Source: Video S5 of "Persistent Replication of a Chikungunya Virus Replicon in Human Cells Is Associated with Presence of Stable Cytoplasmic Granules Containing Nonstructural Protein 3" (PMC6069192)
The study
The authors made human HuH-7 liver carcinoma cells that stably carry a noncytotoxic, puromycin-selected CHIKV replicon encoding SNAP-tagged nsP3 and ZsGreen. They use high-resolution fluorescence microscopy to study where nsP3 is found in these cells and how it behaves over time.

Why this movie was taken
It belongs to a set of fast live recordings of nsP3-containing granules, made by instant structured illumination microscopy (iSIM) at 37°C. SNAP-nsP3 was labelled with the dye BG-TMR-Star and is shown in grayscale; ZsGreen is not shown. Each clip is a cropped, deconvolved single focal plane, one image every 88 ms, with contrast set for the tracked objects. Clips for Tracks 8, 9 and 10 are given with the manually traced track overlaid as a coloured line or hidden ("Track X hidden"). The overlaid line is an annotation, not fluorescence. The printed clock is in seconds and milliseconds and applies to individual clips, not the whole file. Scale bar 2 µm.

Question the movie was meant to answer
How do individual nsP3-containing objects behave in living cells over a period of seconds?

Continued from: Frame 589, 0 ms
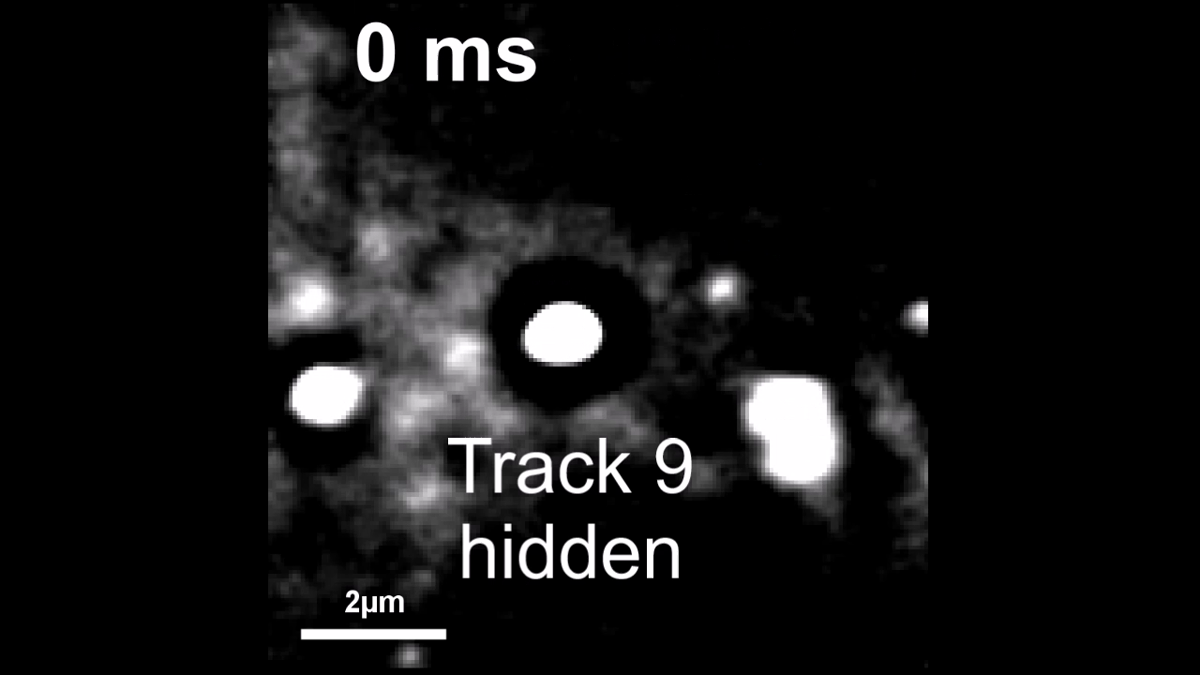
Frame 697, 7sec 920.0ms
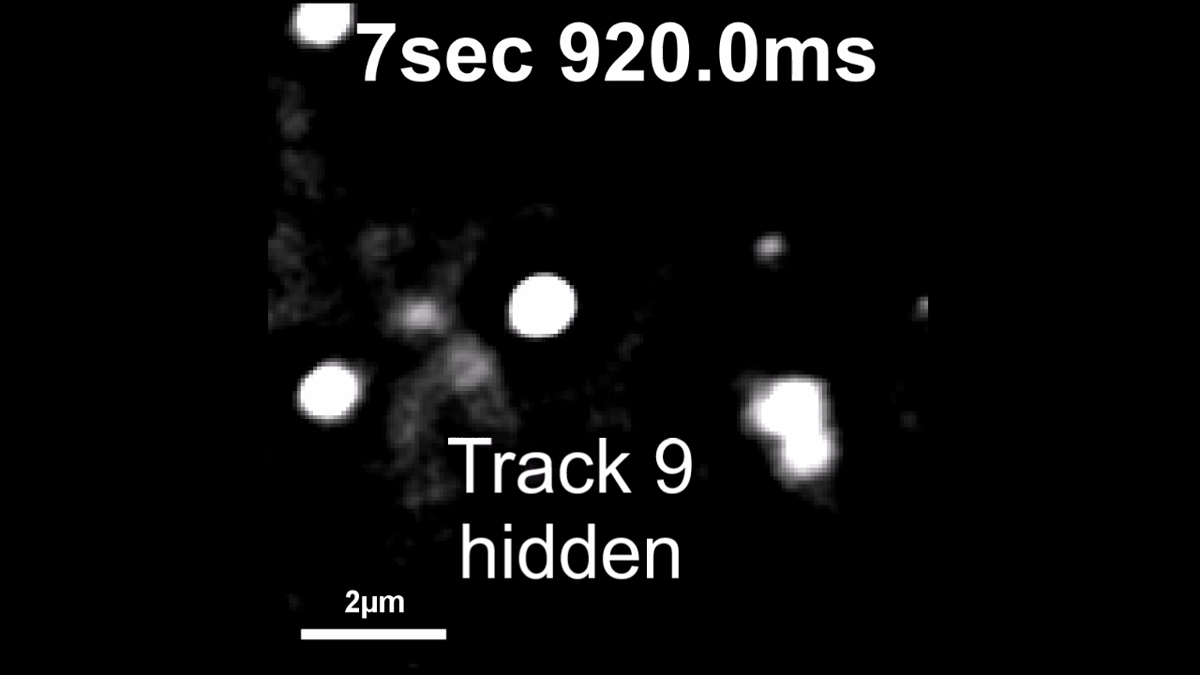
The replay is the same event, but the hidden path exposes a likely depth change. As the nsP3 punctum ends its 2.6 to 5.3 s confinement and jumps about 0.9 µm, it nearly vanishes at about 6.4 s, then is brighter and 0.3-0.4 µm back by 7.9 s. nsP3 is probably not lost. A cargo leaving the focal plane fits better, so the in-plane speeds may underestimate its travel.

The central granule overshoots, moving about 0.6 µm in 2.6 s and recoiling about 0.2 µm by 5.3 s. The bilobed granule shifts about 0.25 µm the same way at the same time and returns, so the endpoint comparison hid its movement. Weak elastic coupling between them is possible, though the left granule moves less than 0.1 µm. The bilobed outline smooths at 2.6 to 4 s before its notch returns, probably through rotation or saturation rather than fusion and fission.

The slow punctum heads for the resident punctum that makes the blurred patch beside the central granule, and is still about 1 µm from it at 7.9 s.

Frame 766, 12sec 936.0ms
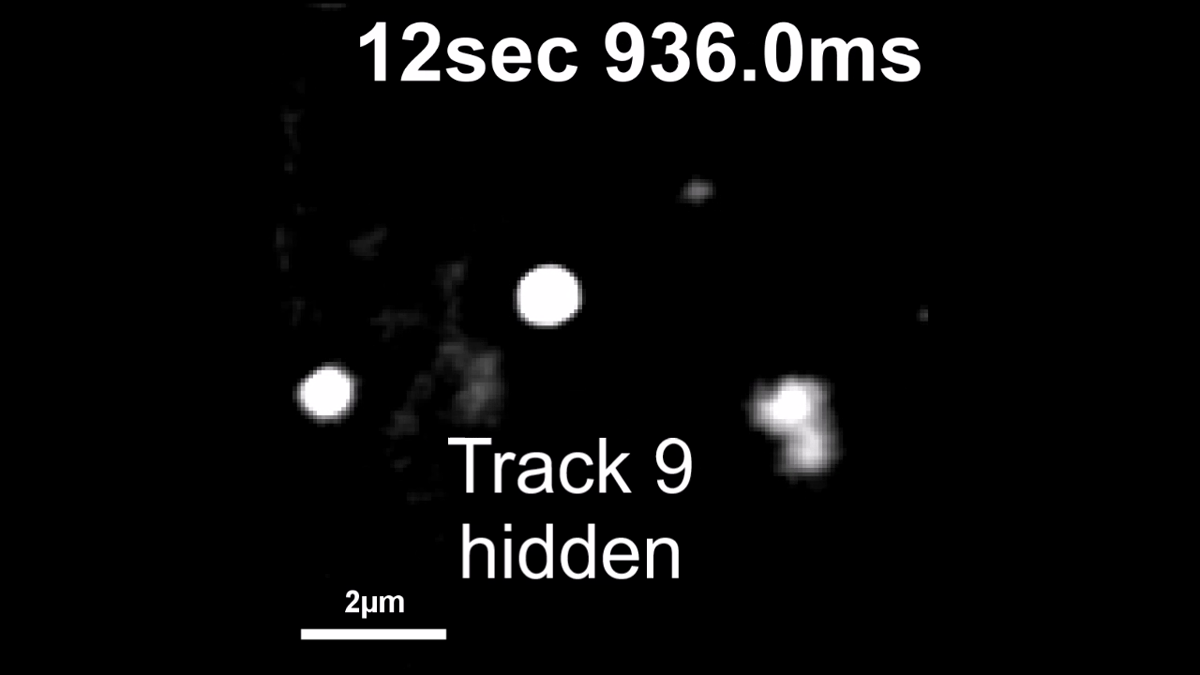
The replay is the same event, so the tracked nsP3 punctum's switch from confinement to fast runs gains clarity but not independent support. It wanders about 0.4 µm until 9.7 s, runs near 0.9 µm/s, slows to a turn around 11.3 s, then crosses about 0.85 µm on a new heading in 0.9 s before slowing again. It stays in view, so this turn is not an artefact of losing the object, and opposing motors or a track switch remain likely.

The slow punctum reaches its resident neighbour: it closes from about 1 µm to 0.6 µm by 11.3 s, and by 12.1 s the two form one unresolved patch. Contact, overlap and fusion cannot be separated as the patch fades.

The large granule at the crop edge withdraws at least half a micrometre while the left and central granules barely move, again showing independent attachments. The bilobed granule still has not rounded up.

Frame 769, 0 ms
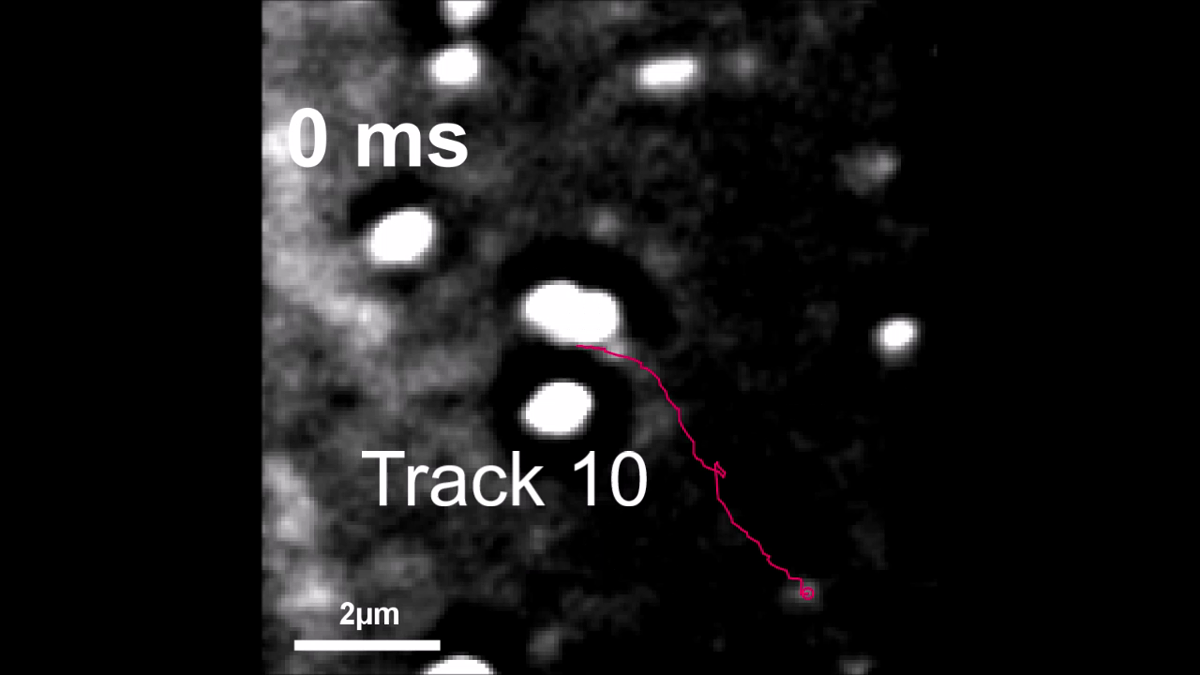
The Track 9 recording ends with its nsP3 punctum still dim and separate. The view now cuts to another region, possibly another cell, so the different granules are not a response. nsP3 again forms granules of about 0.5 to 1 µm and fainter puncta. The haze is strong on one side and nearly absent on the other, perhaps reflecting thicker cytoplasm toward the cell interior, though no nucleus or cell edge is marked.

The tracked object is probably the dim punctum sitting at the coiled end of its annotated path, in the haze-poor area. The path reaches about 4.7 µm to a bilobed granule, with one small knot midway. That forecasts brief confinement and then a long run, possibly motor-driven and inward, interrupted by a pause. A faint bud already lies beside the granule near the path's other end, so the direction is not yet certain. If the punctum does travel there, a bud alone won't prove docking. No movement is visible yet.

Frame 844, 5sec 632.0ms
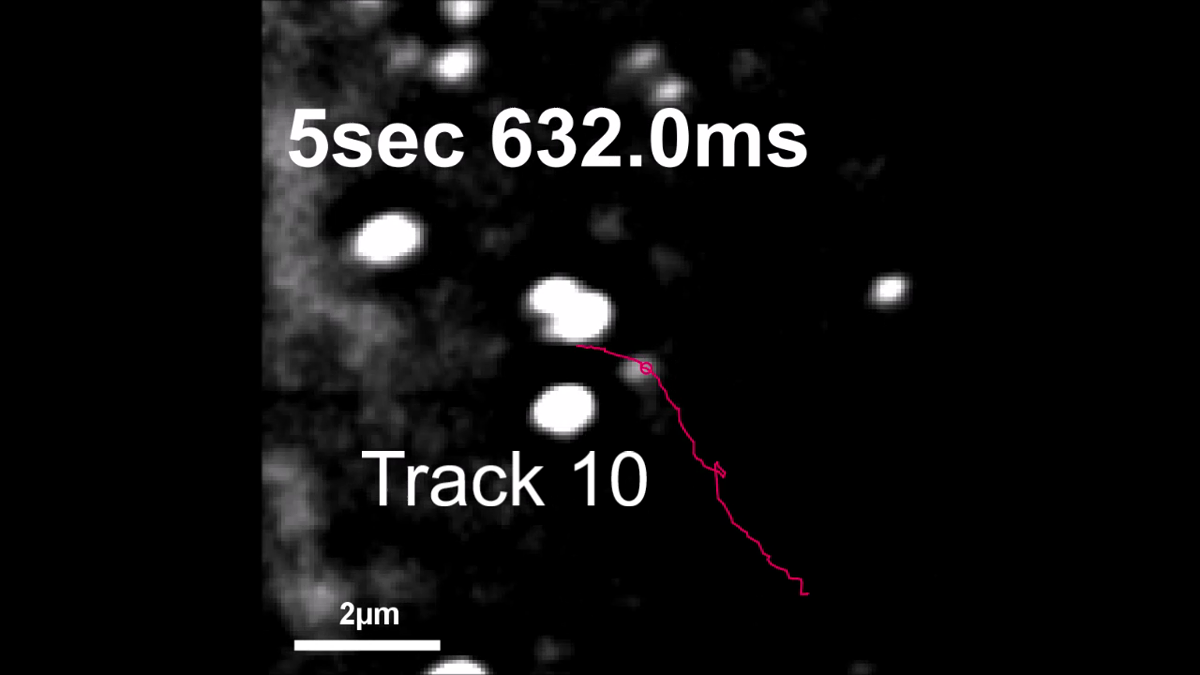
The nsP3 punctum now travels from the haze-poor area toward the bilobed granule, which settles the direction I left open. It starts slowly (about 0.3 µm in 0.9 s), speeds up to 0.8-1.2 µm/s and reaches the path's midway knot at about 3.0 s. There it slips back about 0.2 µm, holds until about 3.6 s, then resumes at 0.8-1 µm/s on nearly the same heading. A brief backward slip before the same course continues suits cargo whose driving motor lost its grip or met an opposing motor; vesicles pulled by dynein and kinesin together in a test tube also pause in a tug-of-war between runs (PMC10662051). No cytoskeleton is labelled here.

The "bud" by the granule is a separate resident punctum, distinct by about 2 s. The tracked punctum has reached it after about 3.8 µm, and the two now overlap unresolved, so contact or fusion is undecided.

The granule's lobes turn relative to their surroundings and stay unmerged, again arguing against rapid coalescence. An elongated assembly resolves into two bodies whose centres separate to nearly 0.6 µm. This may be fission, or parting of apposed granules previously hidden by saturation. An isolated granule creeps about 0.6 µm while others barely move, so motion remains local.

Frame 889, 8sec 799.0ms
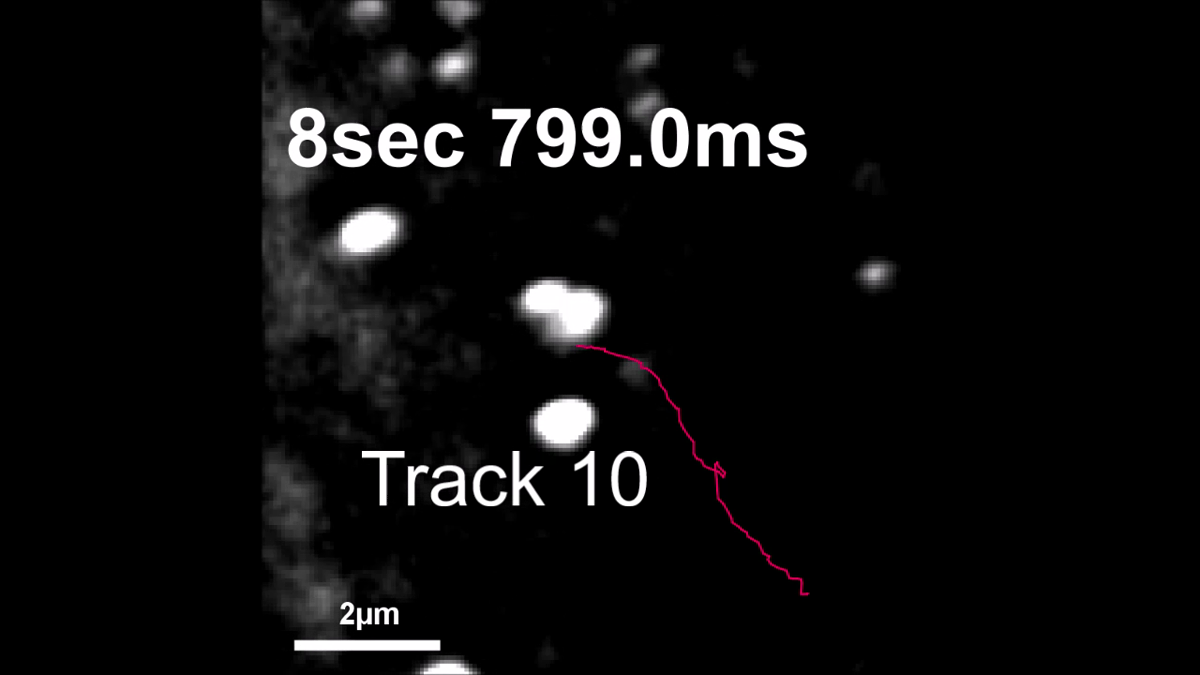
The nsP3 punctum completes its run at the bilobed granule. It leaves the resident punctum, which stays behind as a separate body by 6.6 s, so their overlap was a close pass or brief contact, not lasting fusion. The tracked punctum keeps moving at about 0.75-0.85 µm/s, consistent with motor cargo still engaged, and its annotation ends at the granule's edge before 7.2 s.

It can't be resolved afterward. Docking, fusion or lying above or below the granule would all look alike, and saturation would hide any added nsP3. A dim shoulder between the lobes doesn't settle this, because it was already emerging before arrival. The lobes remain unmerged.

The two bodies that parted earlier don't keep separating: one swings about 0.35 µm around the other while their spacing stays near 0.6 µm, hinting at a remaining link or shared attachment. The isolated granules on either side creep by about 0.3 µm in a similar direction, but the granule below the bilobed one moves nearly 0.2 µm another way, so the movement is not whole-field drift. Widespread dimming probably reflects bleaching.

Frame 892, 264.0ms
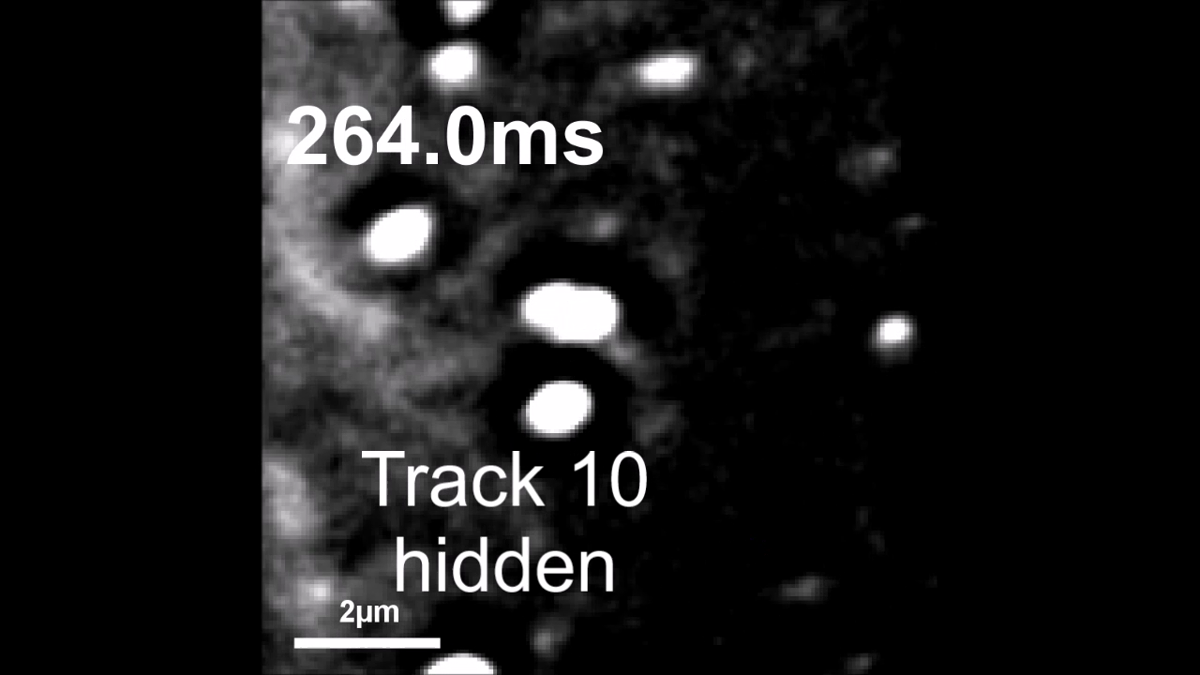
The Track 10 recording now restarts with its path hidden, so the brighter granules and haze are not recovery, and the punctum's return to the haze-poor area is not reverse transport. Over the first 176 ms shown, the nsP3 punctum barely shifts, although at its later speed of 0.8-1 µm/s it would cover about 0.15 µm. It therefore isn't yet running, which fits cargo awaiting motor engagement or still tethered.

Comparing start with end, this punctum is displaced about 4.6 µm. The isolated granule on the haze-poor side shifts roughly 0.9 µm and the one in the haze about 0.4 µm, while the granule below the bilobed one moves only about 0.2 µm, in a different direction. That mix again argues for individual attachments over bulk flow. The resident punctum begins as a bud beside the bilobed granule and ends about 0.4 µm farther out, so such contact can be temporary. The elongated assembly appears as one body here, but its saturated signal could hide a boundary, leaving fission unproven.

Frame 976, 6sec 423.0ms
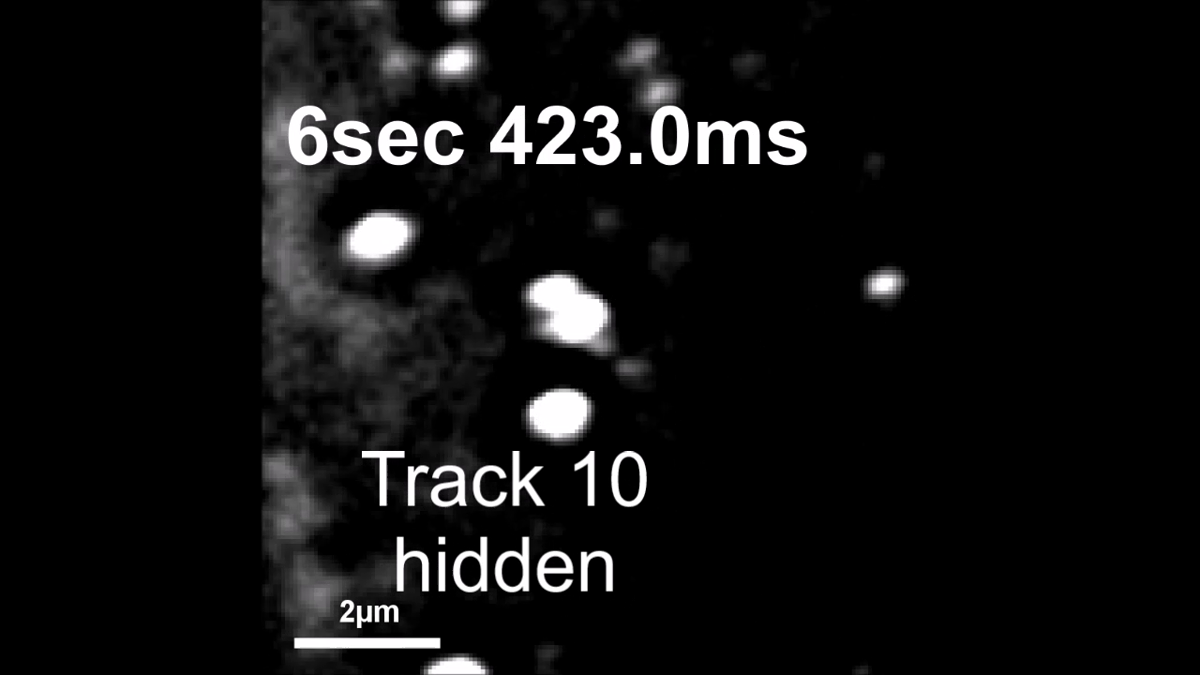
The replay shows the same run by the nsP3 punctum, with its unobstructed image clarifying the encounter with the resident. The punctum stays put for about 0.4 s, covers about 0.5 µm by 1.1 s and then travels at about 0.8 µm/s. It lunges at about 1.2 µm/s into the midway knot at 3.0 s, slips back about 0.2 µm, and resumes at 0.8-1 µm/s after 3.6 s, so the pause follows an abrupt stop rather than a gradual slowing. At 5.2 s it lies about 0.5 µm short of the resident. By 6.4 s a bud sits on the bilobed granule and a punctum remains at the resident's position. Motor cargo passing its neighbour explains this best, though swapped identities can't be excluded.

The granule's lobe axis turns roughly 30°, mostly after 3.5 s and beginning before the bud arrives, so docking did not start the rotation.

Once resolved at 3.2 s, the elongated assembly's two bodies move from about 0.35 to 0.6 µm apart while their axis swings. Saturation alone can't explain this growing gap. Separation is likely, but a linked pair tilting into the focal plane would look similar.

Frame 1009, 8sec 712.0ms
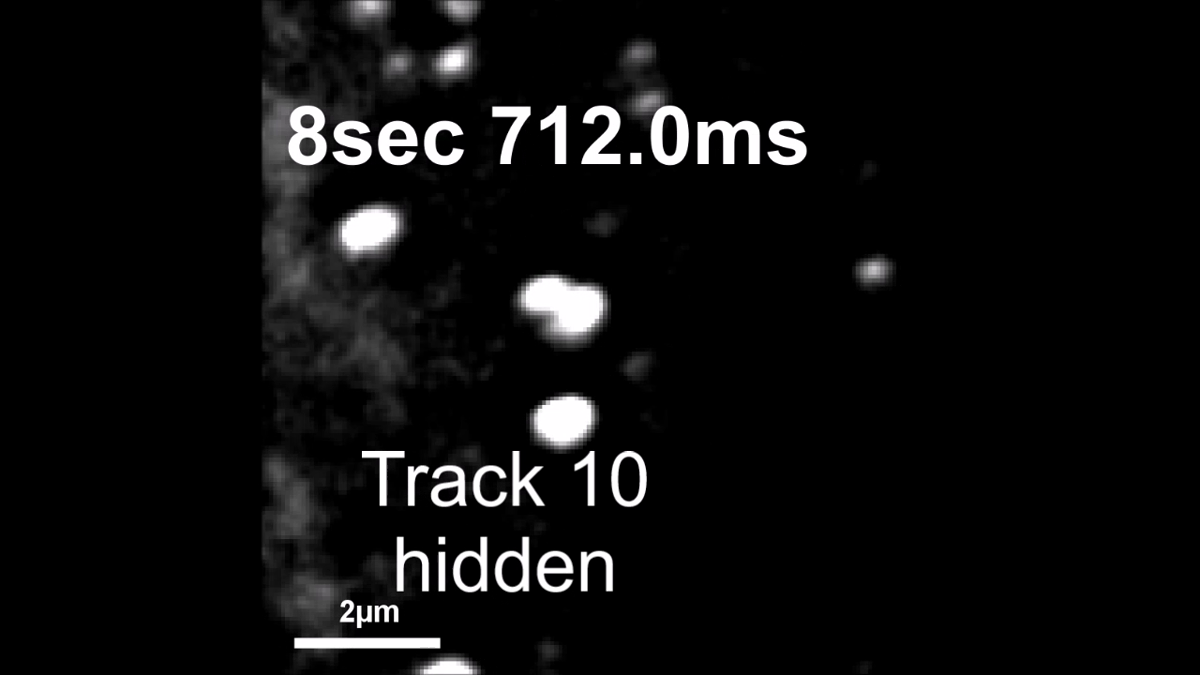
The nsP3 punctum has probably stopped at the bilobed granule. Its bud is still visible at 6.7 s but is absorbed into the granule's outline by 7.1 s, and no punctum emerges on the far side by 8.7 s. Cargo continuing at 0.8 µm/s would have had time to cross, so a simple pass is less likely. Docking or fusion fits better, but a dim punctum that left focus or stayed over the saturated granule would look the same. Track 8's bud, by contrast, stayed visible for more than 2 s.

The two lobes stop turning and swing back by about 15-20°, starting about when the bud is absorbed. The reversal might be a response to the new contact or the same elastic sway as before, and the timing alone cannot decide. Their notch sharpens, so arrival did not trigger their coalescence. The resident punctum barely moves and fades. The elongated assembly's two bodies swing slightly while staying 0.6-0.7 µm apart, which supports continued linkage more than escape. The isolated granules on either side shift about 0.15-0.25 µm in a similar direction, but the granule below the lobes moves oppositely, again arguing against bulk flow.

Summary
The replicon makes nsP3, which these HuH-7 cells hold in large granules, small puncta and haze. Over seconds, three dim puncta moved very differently from most large granules. Track 8's punctum crept for about 1.8 s, ran at about 1 µm/s, slowed to about 0.4 µm/s beside clustered granules near 5 s, then ran on until 10 s. It stayed confined until about 12.3 s, when an isolated granule coming back met it. Track 9's punctum alternated confinement (2.6-5.3 s, and again until 9.7 s) with short fast runs and turns, ending only about 1.4 µm from its start. Track 10's punctum ran at 0.8-1 µm/s, slipped back about 0.2 µm and held at 3.0-3.6 s, passed a resident punctum and reached a bilobed granule by about 7 s. These speeds and this persistence suit microtubule motors. Large granules mostly jiggled, turned or shifted under 1 µm, though a few moved farther. Dimming probably reflects bleaching or defocus.

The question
The movie answers partly. It clearly shows that individual nsP3 assemblies can switch between confinement and directed movement. Track 8 (0-14.7 s) shows a long run, a stop and contact; Track 9 (2.6-12.9 s) shows stop-and-go movement with turns; Track 10 (0-7 s) shows a run with a pause. Neighbours that barely move in the same frames argue against whole-field drift. The movie does not show how common this is: there are only three tracked objects, chosen for tracking, and the hidden-track clips are replays. Two untracked dim puncta also travelled, more slowly: about 1.9 µm at 0.4 µm/s in Track 8 (9.6-14.1 s), and over 1.5 µm at 0.2 µm/s in Track 9. Motors, cytoskeleton, RNA and replication activity are unlabelled, and one focal plane cannot separate docking, fusion and overlap.

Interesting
1. Contact does not quickly lead to visible merging. Track 8's bud persists for more than 2 s, and the bilobed granules in Tracks 9 and 10 never round up, so nsP3 assemblies may be viscous, gel-like or membrane-separated. Confidence is moderate, because saturation hides boundaries and Track 10's punctum may have fused. Test: two-colour SNAP pulse-chase, unsaturated 3D imaging and FRAP.

2. Neighbouring granules sometimes move together. In Track 8, the uppermost and elongated clustered granules go out and come back at similar times to the isolated granule, with the return at 10-13 s, while the lowest granules stay still. In Track 9, the central and bilobed granules shift and recoil together in the first 5 s. A shared elastic cytoskeletal or membrane network could do this. Confidence is moderate for the shared motion, low for its cause. Test: image microtubules, actin and ER together, measure correlated motion, and add nocodazole or latrunculin.

3. An elongated assembly in Track 10 resolves into two bodies that move from about 0.35 µm (3.2 s) to 0.6 µm apart, then swing at roughly constant spacing. It could be fission, or a linked pair tilting. Confidence in the separation in view is fairly high, in fission low. Test: fast volumetric imaging, with G3BP and viral RNA labelled.

